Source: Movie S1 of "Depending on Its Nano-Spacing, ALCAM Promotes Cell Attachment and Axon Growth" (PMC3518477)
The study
The authors culture single cells from dorsal root ganglia of embryonic day 9 chick embryos on glass carrying regularly arranged gold nanodots. The extracellular domain of ALCAM, a cell adhesion molecule, is coupled to the dots; the space between them is passivated with polyethylene glycol so that other proteins do not deposit there. Dot spacing sets ALCAM density, and the authors test what that density does to axons, growth cones (the sensory tips of axons) and cell attachment.

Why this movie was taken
It is one of a set of five, on 54, 70 and 86 nm patterns and on coverslips coated with poly-L-lysine with or without ALCAM. This one shows a growth cone on the 54 nm pattern after 1 day in culture. Single panel, phase contrast (grey), 63x objective, no fluorescent marker. One image every 10 s for 1 h (361 frames); playback 5 frames/s. No clock or scale bar is printed in the frames seen.

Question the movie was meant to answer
How do the position and shape of the growth cone and its protrusions behave over time on this substrate?

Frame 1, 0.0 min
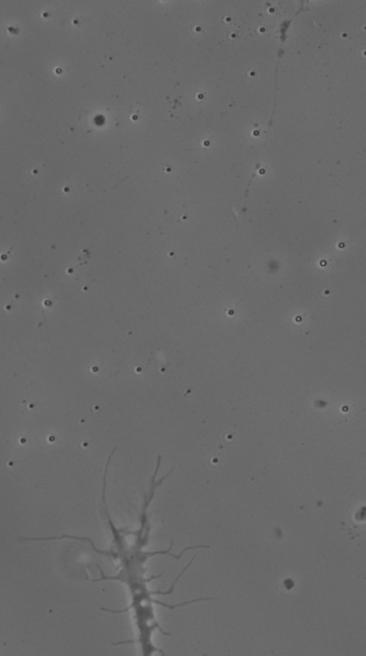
A chick sensory neuron is advancing its axon across ALCAM-coated gold dots. The growth cone at the axon's tip is its sensing and motile end: bundled actin pushes out filopodia, thin actin veils spread between them, and microtubules follow from the axon shaft. In growth cones generally, actin flows rearward under myosin pull. Receptors bound to the substrate can couple to that flow, so filopodia hold and the cone moves forward; where coupling fails, filopodia retract. Here ALCAM, probably bound by ALCAM on the axon itself, is offered only at the dots, because the PEG between them resists adhesion. The 54 nm pattern is the densest of the three, so the movie asks whether this many anchoring points support persistent advance and stable protrusions.

At the start, the growth cone is slender and branched rather than a broad fan. Two long processes reach ahead from its tip, one of them forked, and little flat lamella is visible between them. Filopodia also project sideways from the cone and the axon behind it, several of them kinked, which may mark points of attachment along their length. The phase-dark, thick core suggests that organelles and cytoskeleton already fill the region behind the tip. A single frame cannot tell whether these protrusions are extending, holding or retracting.

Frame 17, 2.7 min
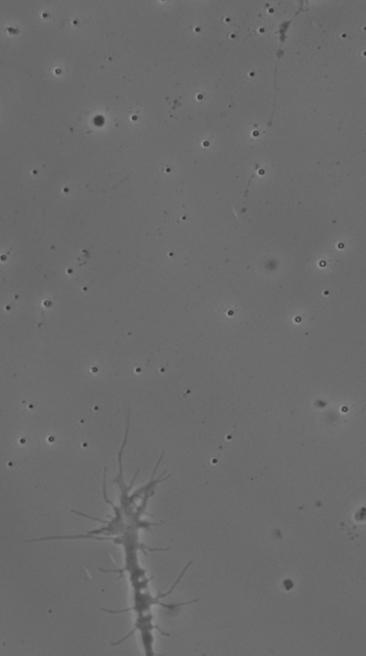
The growth cone is rebuilding its front within minutes while much of its side anchorage stays in place. By 0.5 min the right-hand process had spread a thin veil between its filopodia, probably by branched actin assembly, but the veil narrowed and broke up into strands over the next minute. The two processes then drew together and by 2.2 min had merged into one compact palm with radiating filopodia. The slender fork seen at the start was therefore a passing shape.

By 2.7 min a long new filopodium reaches beyond the earlier front, and the palm sits somewhat farther forward. Behind it, the broad neck has narrowed into an axon-like cylinder, suggesting consolidation as microtubules and organelles follow.

The long left filopodium remains and has straightened, as expected if it is held at its far end under tension; its fainter look midway is partly defocus. Several axonal side filopodia also persist, consistent with ALCAM attachment, though one on the right has shortened.

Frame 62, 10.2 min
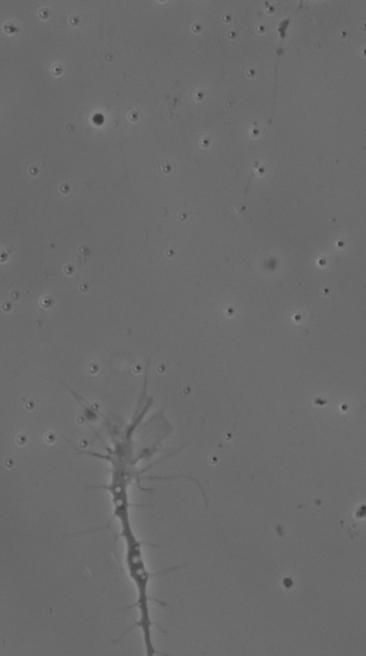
The growth cone advances in a burst, and the axon consolidates behind it. Until about 5 min the palm barely moves while its filopodia fan out, then kink and draw together. A leading process then shoots ahead by 6.3 min, and the palm follows by 7.7 min, as expected if anchored filopodia pull against rearward actin flow. The forward reach then changes little, and effort shifts to spreading: thin veils appear by 9.0 min, and a broad, round-edged one lies beside the leading process at 10.2 min, probably branched actin assembly and perhaps only loosely attached.

The long left filopodium now leaves the axon shaft, shorter and fainter, because the cone has passed its base. Its partial loss suggests ALCAM anchorage is reversible. On the right, a new filopodium lengthens while its end bends rearward, so that end is probably not held taut.

Phase-bright vacuoles now line the former palm as it narrows into axon; they may be membrane retrieved by endocytosis.

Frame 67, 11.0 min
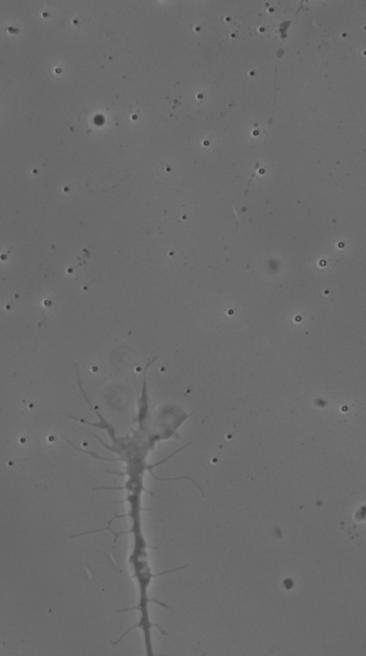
The growth cone reworks its front without gaining ground. The broad veil on the right lifts and rolls up within about half a minute: its edge thickens into a curved arm at 10.5 min, coils into a hook by 10.8 min, then partly reopens as a small fan. Such ruffling supports the earlier guess that the veil was poorly attached, so actin assembly and contraction could bend it freely. The leading process thins, then thickens again by 11.0 min, while left-hand filopodia converge into a branched arm, giving a three-armed cone.

Behind it, the curved axon straightens as its neck swings right, probably because tension among the arms has been rebalanced. The long left axonal filopodium has its root drawn into a fork but stays straight, as expected of a tether under tension. Its far end is giving way, however: with the glass in equally sharp focus it now ends closer to the axon than at 5 min, and it is about a third shorter. The fading seen earlier was therefore partly real retreat, and the hold at its tip is slipping.

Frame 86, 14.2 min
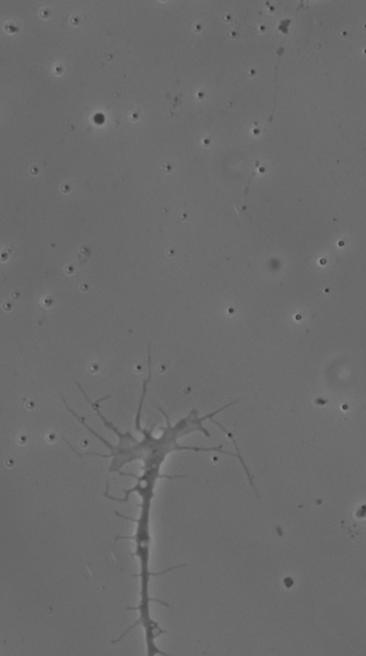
The growth cone shifts its effort sideways, spreading a broad palm without moving its body far forward. Its front is remodelled into curled, stubby processes by 12.0 min. The right arm then re-extends and carries a veil by 13.2 min, thins by 13.7 min, and thickens again by 14.2 min, forking into filopodia. Its far filopodium now points rearward, having folded round within about 20 s, so it is unlikely to be held firmly. The leading process is reduced to a slender filopodium, while thin lamella fills in between the left filopodia, probably by branched actin assembly. Bright pockets at the palm's front edge appear and vanish within 10 to 20 s, so they are probably gaps between folding processes.

The long left axonal filopodium is still present at 11.5 min but only short stubs remain by 13.2 min, with the glass back in focus. Its slow retreat has ended in loss, so even that apparent tether was reversible; a right axonal filopodium persists.

One vacuole cluster runs rearward down the axon while another stays near the neck and a third in the shaft barely moves, consistent with selective retrograde transport.

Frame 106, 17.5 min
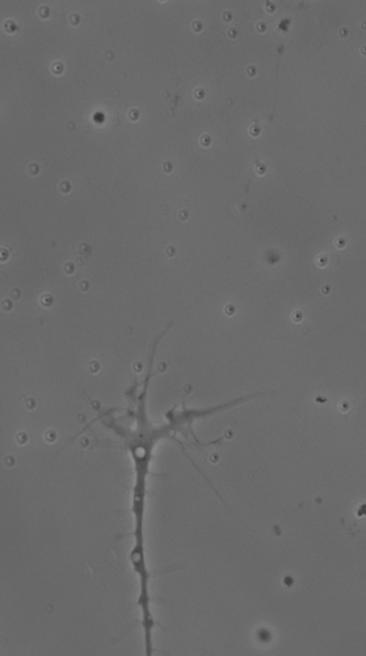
The growth cone trades its broad palm for long processes, exploring more widely while its neck makes only slow forward progress. The right arm spreads a veil at 14.7 min, curls into stubby processes by 15.3 min and spreads again, then narrows by 17.5 min into a tapering process reaching farther out than before. The leading process also lengthens and thickens, while the left filopodia retract or converge into a shorter arm, restoring a three-armed cone. Branched actin probably refills the veils between rounds of contraction, with growth gradually favouring the two longest processes.

Beneath the right arm, a branched filopodium keeps its tip region nearly in place as its root shifts, suggesting distal anchorage. A thin rearward filopodium that appears there by 17.0 min is much longer 10 s later.

Two vacuoles at the neck draw together and give way to one by 15.3 min, possibly by fusion. That vacuole then moves forward to the base of the palm, while short side filopodia on the axon keep their roots. Contents of the shaft may thus be carried forward as the axon lengthens, as in chick sensory axons on laminin, where microtubules and docked mitochondria advance in bulk (PMC5544698). The vacuole farther back instead slips rearward.

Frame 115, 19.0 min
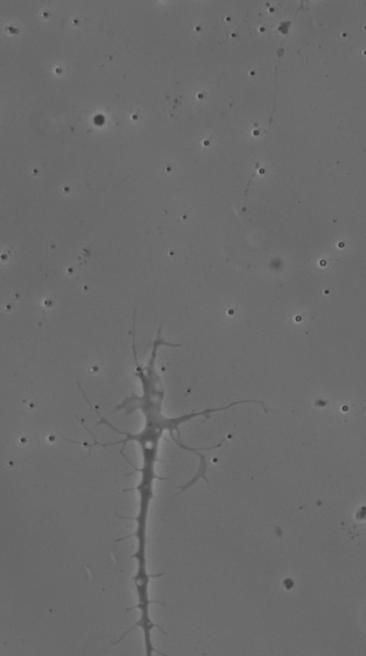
The growth cone withdraws material from its right arm and builds up its leading process, so effort turns forward again. The thick right arm thins to a slender, bent filopodium by 19.0 min. The leading region meanwhile breaks into veils and loops at about 18.0 min, extends two long filopodia by 18.5 min, then fills into a thick palm. Branched actin and cytoplasm probably refill this front, but the neck advances only slightly.

The thin rearward filopodium is gone by 18.0 min. A thicker process grows in much the same direction from 18.3 to 18.7 min, then bows into a hook by 19.0 min as its root shifts toward the neck, so it is probably poorly held. Beside it, the older right filopodium keeps its tip in place as its root shifts, strengthening the case for distal anchorage.

The axonal vacuole jumps rearward after 18.7 min, suggesting intermittent, motor-driven transport. More axonal side filopodia appear, but sharper focus explains part of that.

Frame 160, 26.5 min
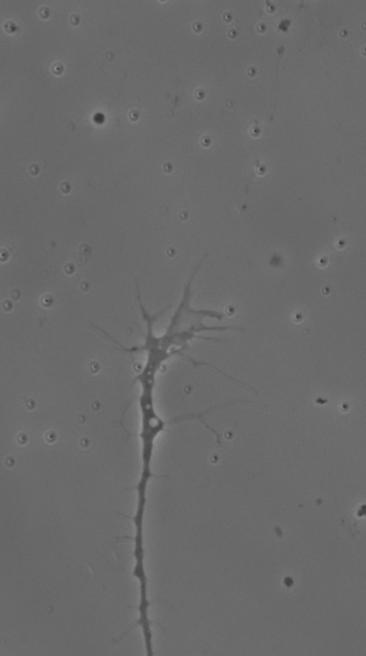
The growth cone makes a second forward burst, leaving its old palm behind as axon. Between 19.0 and 20.3 min the thick leading region thins and a new forked palm spreads ahead. Its main body then gains little ground while the front is remodelled: one arm sweeps into an arch at 21.5 min, veils fill in by 24.0 min, and a palm skewed to the right stands at 26.5 min. As in the first burst, advance alternates with exploration, probably as actin assembly and anchorage fall in and out of step.

The former right arm is now an axonal side filopodium that bends toward its root at 22.7 min and straightens again while its tip region holds, as expected of a tether under tension. Its root and that of its lower neighbour converge into a shared stem by 26.5 min, perhaps by zippering. At 22.2 min two left filopodia, and the lower right one, end at specks fixed on the glass, so some anchors may be surface deposits instead of bare ALCAM pattern. The left filopodia fade after 25.3 min, although defocus exaggerates this.

The large vacuole moves forward until about 24 min, from behind the right filopodium's root to level with it, while the left axonal filopodium's root stays put. Shaft contents thus again advance past fixed membrane attachments.

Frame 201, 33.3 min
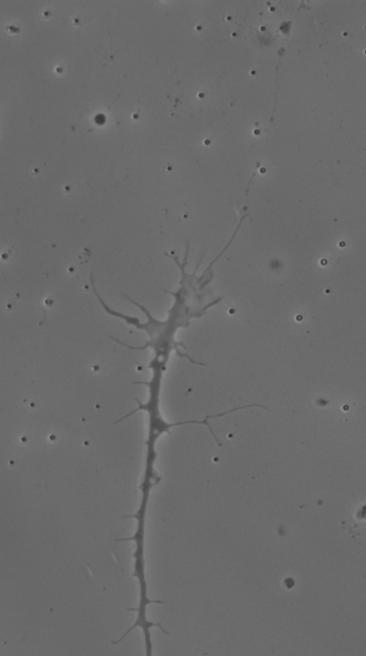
The growth cone splits its effort between two competing arms, then favours the right one and moves modestly forward. The palm opens into a Y by 27.7 min. The right arm thickens by 30.0 min while the left thins, but the left re-extends by 31.0 min and both are reduced by 32.2 min. By 33.3 min a veiled palm has refilled the right side, probably through branched actin assembly, and sends a long filopodium forward; the left arm remains long and curved. The faint line beyond that filopodium was already there, so it is not new growth.

A long filopodium from the right side of the cone swings rearward by 29.3 min and crosses the branched axonal filopodium. By 30.0 min it joins that filopodium near its branch point; the junction then slides outward and pulls the upper branch into a V until 30.7 min, and the two are separate by 31.0 min. This fits brief adhesion and pulling between filopodia of one neuron. Through it the branch point and lower tip hold; that tip lies at a small speck on the glass.

The large vacuole at the old neck leaves rearward after 30.0 min, perhaps breaking up, while another persists in the new neck. Left filopodia visible at 27.7 min suggest their earlier loss was overstated by defocus.

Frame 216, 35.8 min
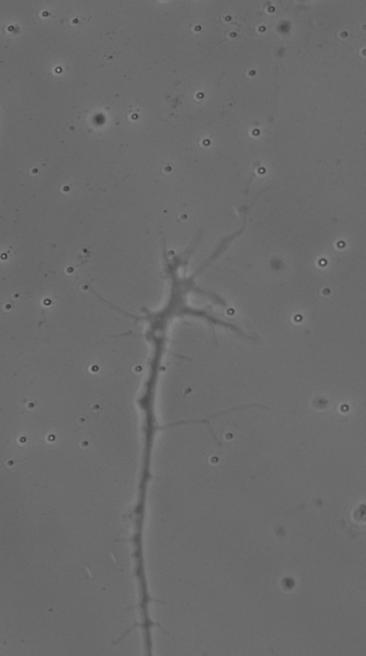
The growth cone swings its effort sideways again. Its veiled front breaks up into bare strands and loops by 34.2 min, contracts to a small palm by 34.7 min, then respreads with radiating filopodia at 35.0 min. Two right-hand arms follow; the lower is thick by 35.3 min and longest by 35.8 min. Contraction probably clears the veils before branched actin refills whichever filopodia are best placed. The most forward reach hardly changes.

The left arm loses its bulk within half a minute, leaving a thin filopodium that straightens while its tip stays nearly in place, so cytoplasm drains back but distal anchorage survives. The long leading filopodium also persists, thickening again by 35.8 min. By contrast, one left axonal filopodium has shrunk to a stub, confirmed in focus at 35.0 min.

The neck vacuole moves steadily forward, while the one farther down the axon moves rearward until at least 34.7 min. The branched filopodium's root scarcely shifts, so the whole axon is not sliding; the neck's contents are probably being drawn or carried into the cone.

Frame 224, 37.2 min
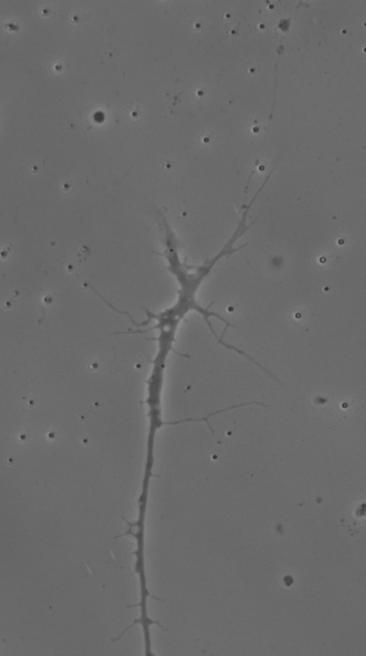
The growth cone converts its sideways effort into two forward arms, restoring a Y while its neck barely advances. The two right-hand arms meet in a loop at 36.0 min and collapse into a veiled stub by 36.3 min. By 36.5 min only a slender stem with two diverging filopodia remains. As this side empties, a small left-front palm extends filopodia and fills into a thick arm by 37.0 min. The long leading filopodium also thickens and gains side branches. Cytoplasm and branched actin are probably being redistributed, while the shrinking palm becomes a narrow, concave-sided neck.

The lower right filopodium keeps lengthening until 37.0 min, when its neighbour meets it and it kinks at the contact. It is straighter by 37.2 min, still linked by a fine bridge, suggesting brief filopodium-to-filopodium adhesion and pulling.

The left tether keeps its tip in place but sags near its root, probably from reduced tension. The neck vacuole has nearly stopped, so its earlier forward movement was intermittent.

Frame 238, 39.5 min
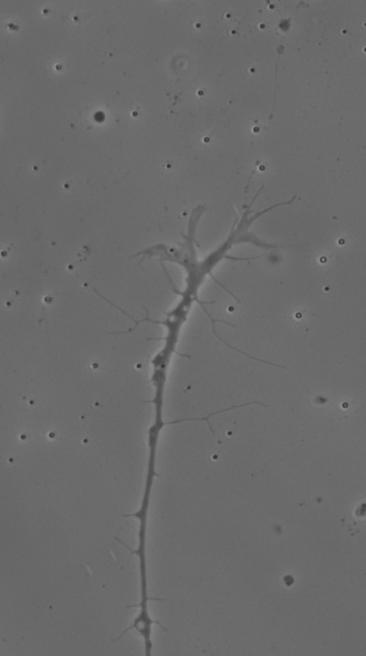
The growth cone commits more material to its right arm, which becomes the main route forward, while the left arm is repeatedly rebuilt. The left arm shrinks by 37.5 min, then sweeps across to meet the right arm near its tip at 38.0 min. That large loop collapses by 38.3 min, and the left arm re-extends outward by 38.7 min. By 39.5 min a thick trunk continues from the neck into the right arm, which fans into several processes, while the left side has only thin, veiled branches. Microtubules and organelles probably follow the better-supported arm. The farthest reach does not increase, so this is consolidation rather than fresh outgrowth.

The lower right filopodium separates from its neighbour by 37.5 min, then shares a stem with it again. Its tip shifts early and then holds, consistent with new anchorage.

The neck vacuole creeps forward again after 38.7 min, with smaller ones ahead. Far back in the axon, a vacuole now sits well rearward of its earlier place, probably the same one transported retrogradely.

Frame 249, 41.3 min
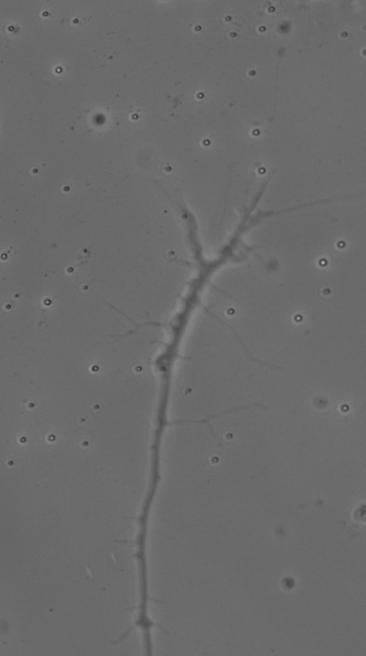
The growth cone restores its Y by turning a collapsing bridge into a new left arm, while the right arm stays the main trunk. By 39.8 min a left process meets the right arm, closing a loop that shrinks toward the fork by 40.3 min and is gone by 40.7 min. This second such contact fits brief adhesion followed by contraction. A slender filopodium already stands on the left; a small veil appears at its base at 40.7 min, and the filopodium thickens into an arm by 41.3 min, probably as actin and cytoplasm fill it.

The right arm spreads a rounded veil at 40.7 min, then replaces it with a long sideways filopodium reaching the field edge by 41.3 min, although changing focus may exaggerate that growth. The fork itself barely advances.

The lower right filopodium becomes sharply kinked by 40.2 min and straightens again by 41.0 min while its tip holds, so its tension varies without loss of distal anchorage. Defocus hides the neck vacuoles' fate.

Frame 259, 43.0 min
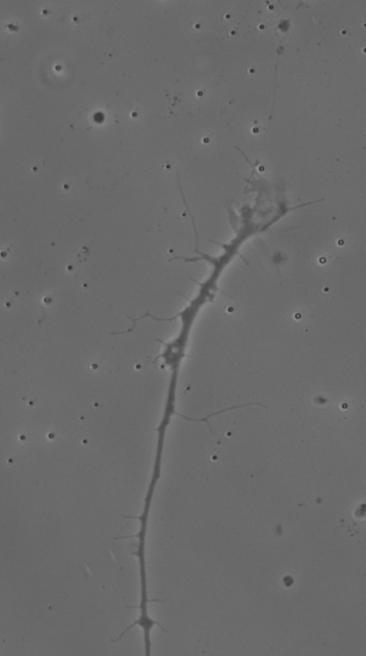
The growth cone resolves its Y in favour of the right arm, which becomes a direct continuation of the axon. The left arm is still thick at 41.7 min but drains to a slender filopodium by 42.2 min, leaving a short branched stump. Meanwhile the right arm fills with looped veils by 42.5 min and carries a lacy palm by 43.0 min, as cytoplasm and branched actin probably shift into it. The trunk thickens and straightens, but the palm's forward reach changes little; the long sideways filopodium has shortened.

A new filopodium shoots rearward from the right arm by 41.8 min, and joins the lower right filopodium at 42.5 min. That filopodium's outer part is lost at contact; both shorten by 42.7 min and are essentially gone at 43.0 min. Contact-driven pulling may have freed its tip, so its anchorage, which I called durable, was reversible. The branched axonal filopodium keeps its branch point as its root shifts.

With sharper focus, vacuoles are visible again in the old and newer neck.

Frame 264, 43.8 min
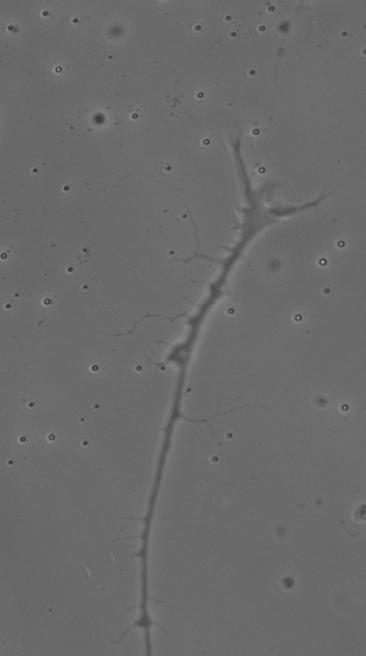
The growth cone splits its lacy palm into a new Y, farther forward than the last, so favouring one arm only moved the next choice point ahead. The palm's looped veils draw together by 43.3 min into a tapering forward process, while two filopodia diverge on the right. These right-hand filopodia close into a narrow loop by 43.5 min and fill into one thick arm by 43.8 min. The forward arm sends out a thin, kinked tip at 43.7 min, then becomes thick and straight. Contraction probably gathers the veils while actin and cytoplasm flow into both arms. The farthest reach ends little changed, although the fork advances modestly.

The distal axon straightens and shifts rightward, probably pulled by the right arm. The branched left stump and the left and right axonal filopodia keep their outer anchor points as their roots move, consistent with distal anchorage. Short spikes along the neck's left side may be retraction fibres left by this shift. The stump's long branch loses its outer end. The old-neck vacuole moves with the shaft.

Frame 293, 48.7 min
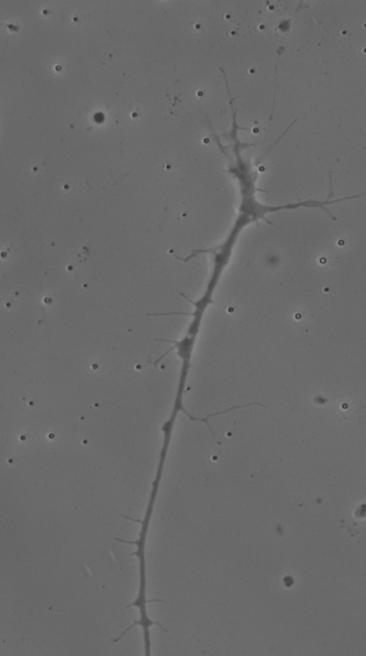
The growth cone now favours its forward arm, reversing the earlier preference for the right side. The right arm lengthens and thickens by 44.7 min, while the forward arm is remodelled into a left-leaning palm by 45.5 min and loops by 46.3 min. A long leading filopodium then extends by 47.0 min, and by 48.7 min a thick, filopodia-bearing trunk stands behind it. The right arm instead thins; veils and a backward-curving process near its base at 47.8 min are gone by the end, leaving a slender, branched process that still reaches far out. Actin and cytoplasm have probably shifted forward, although the fork hardly advances. The distal axon straightens and swings back left, as expected if pull from the forward arm now dominates.

The left axonal filopodium loses everything beyond its kink by 47.8 min, yet stays taut to that point, supporting the idea that kinks mark attachments. The branched right filopodium keeps its branch point. Swellings appear successively farther back in the axon, consistent with retrograde transport.

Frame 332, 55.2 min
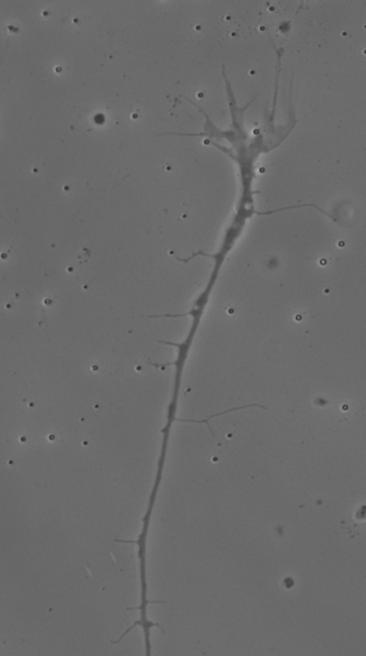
The growth cone gives up its right arm and makes the forward arm the new axon tip, so the old fork becomes neck and the choice point moves well ahead. The forward arm splits at 49.7 min, but by 52.0 min a thick trunk has replaced that fork. Its leading process then shoots out, reaches almost to the field's edge between 53.2 and 53.8 min, and partly retracts by 54.5 min. A palm opens behind it and by 55.2 min fans into radiating filopodia, with a thin veil on the right, probably refilled by branched actin. From 52.5 min a second long filopodium runs along the faint line seen earlier to a dark deposit on it, perhaps following a track there.

The right arm drains to a filopodium and loses its far end by 53.0 min. What remains bends to its lower branch, whose tip stays in place, so anchorage differs even between branches of one process.

The axon straightens, shifting the branched filopodium's root while its branch point holds. Two vacuoles at the old fork draw together until they touch at 52.2 min and are one by 52.3 min, which then looks larger, again suggesting fusion.

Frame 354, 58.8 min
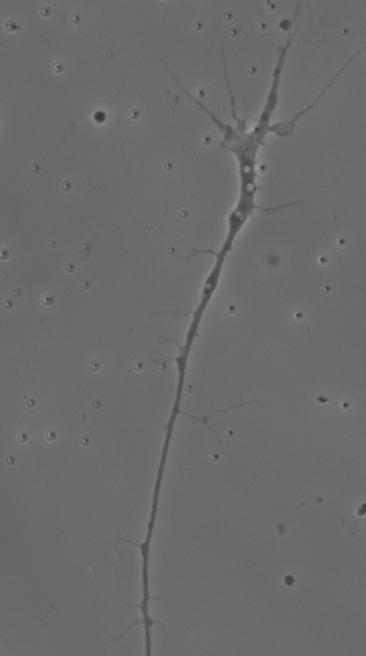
The growth cone rebuilds its tip around a thick leading arm without moving its fork appreciably forward. By 55.8 min the radiating palm has drawn together into a Y, and its leading process already reaches close to the field's edge. The left branch carries a veiled fork at 56.3 min, then thins to slender filopodia. The right branch curls and ruffles by 57.7 min, straightens and thickens by 58.8 min, and is joined by a filopodium that lengthens sharply after 58.2 min, with a small veil at its base. Contraction probably gathers the veils before actin and cytoplasm refill the arms.

The former right arm holds its kinked shape until 57.7 min, then by 58.2 min loses roughly everything beyond the kink. Its distal anchorage was therefore reversible, and the remnant again ends near a kink, a likely attachment. The branched axonal filopodium persists.

Two vacuoles stand in the neck; the smaller enlarges, and both creep forward late, while the axon's anchors scarcely shift.

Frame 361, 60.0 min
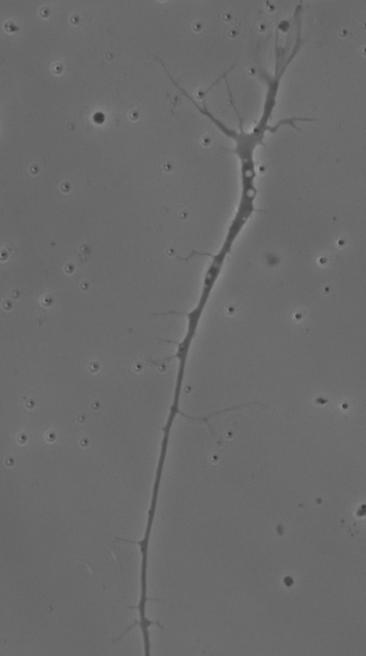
The growth cone ends the hour as it began, rebuilding its arms faster than its fork moves. The long right filopodium swings rearward within 20 s, crumples into a loop by 59.3 min and a forked stub by 59.7 min, then re-extends sideways. So free a swing implies that its tip was never firmly bound. The left palm meanwhile draws in as its filopodium thickens into an arm and gains a branch that crosses its neighbour. The leading arm broadens into an uneven veil, then forks above a smooth trunk, probably as contraction gathers branched actin.

The former right arm's remnant shrinks to a stub by about 59.2 min, so that kink attachment was also temporary. The left kinked and branched right axonal filopodia still hold, the left one ending close to a speck on the glass.

The rear neck swelling disappears by 59.7 min as a swelling appears farther back, consistent with retrograde transport, while two neck vacuoles stay. Over the hour the axon made net advance with reversible, selective anchorage. Nothing here reports which contacts were made through ALCAM, and this movie alone cannot say whether dot density matters.

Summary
An axon grows when its growth cone extends actin-based protrusions, anchors some of them and fills a favoured one with cytoplasm, which then consolidates into axon, probably as microtubules follow. Here ALCAM on the dots supplies the intended anchorage, and rearward actin flow probably supplies the pull.

Over the hour this growth cone's fork crossed about 60% of the field's length, half of it by about 30 min. Advance was quickest at about 5 to 7.7 min, near 20 min, at 41 to 44 min and near 50 min, and slower between. My notes dwelt on pauses, but the gains add up to sustained advance. Between them the cone became a palm, a Y or three arms, and the favoured arm switched: right at 43.0 min, forward by 48.7 min and the new tip by 55.2 min. Abandoned arms drained into filopodia. Most side filopodia were lost, but a few held to the end. The axon straightened and swung as arm tension changed.

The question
The growth cone advances strongly and without lasting reversal, but unevenly, and its course bends rightward before turning forward again (compare 0.0, 17.5, 35.8, 43.8 and 60.0 min). It stays slender and branched; broad veils last only minutes and often ruffle or collapse (10.2 to 11.0 min). Long protrusions form, merge, drain and retract within minutes, while a subset holds fixed outer points for tens of minutes (the branched right axonal filopodium, 26.5 to 60.0 min).

The movie answers the descriptive question clearly for this one cell. In the companion movies, the cones on 70 and 86 nm patterns are also filopodial and branched, whereas those on poly-L-lysine, with or without ALCAM, carry broader veils at the times I sampled. With one cell per substrate this cannot establish an effect of dot spacing, and without a scale bar I give no speeds.

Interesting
1. Anchors and trails. Kinks and branch points hold while roots move, so attachment is concentrated at a few points. Several held ends sit on specks fixed to the glass (22.2 min; the branched filopodium's lower tip), and leading filopodia follow a faint line present from the start (52.5 to 60.0 min). ALCAM may therefore not be the only attachment or cue. I am fairly sure of the anchoring, unsure of its molecules. Filopodia also hold on the 70 nm pattern, where few specks are visible. Test with labelled ALCAM, stains for membrane and matrix residue, blocking antibodies and speck-free areas.

2. Filopodia pull on each other. Filopodia of this one neuron meet, deflect and part within a minute or so (30.0 to 31.0, 37.0 and 42.5 min), and the last contact ended with both being lost. Confidence in the contacts is high, in adhesion moderate. Test with laser cutting and blocking antibodies.

3. Vacuole traffic. Phase-bright vacuoles mostly drift slowly forward past fixed side-filopodium roots, broken by fast rearward runs (12 to 14, 30 to 34, 44 to 48 min), and some seem to fuse (15.3, 52.3 min). The drift resembles the bulk forward movement of microtubules and docked mitochondria in chick sensory axons (PMC5544698); the runs suggest motor-driven retrograde transport. Confidence in the movement is high, in the vacuoles' origin low. Test with labelled microtubules, dextran uptake and dynein inhibitors.

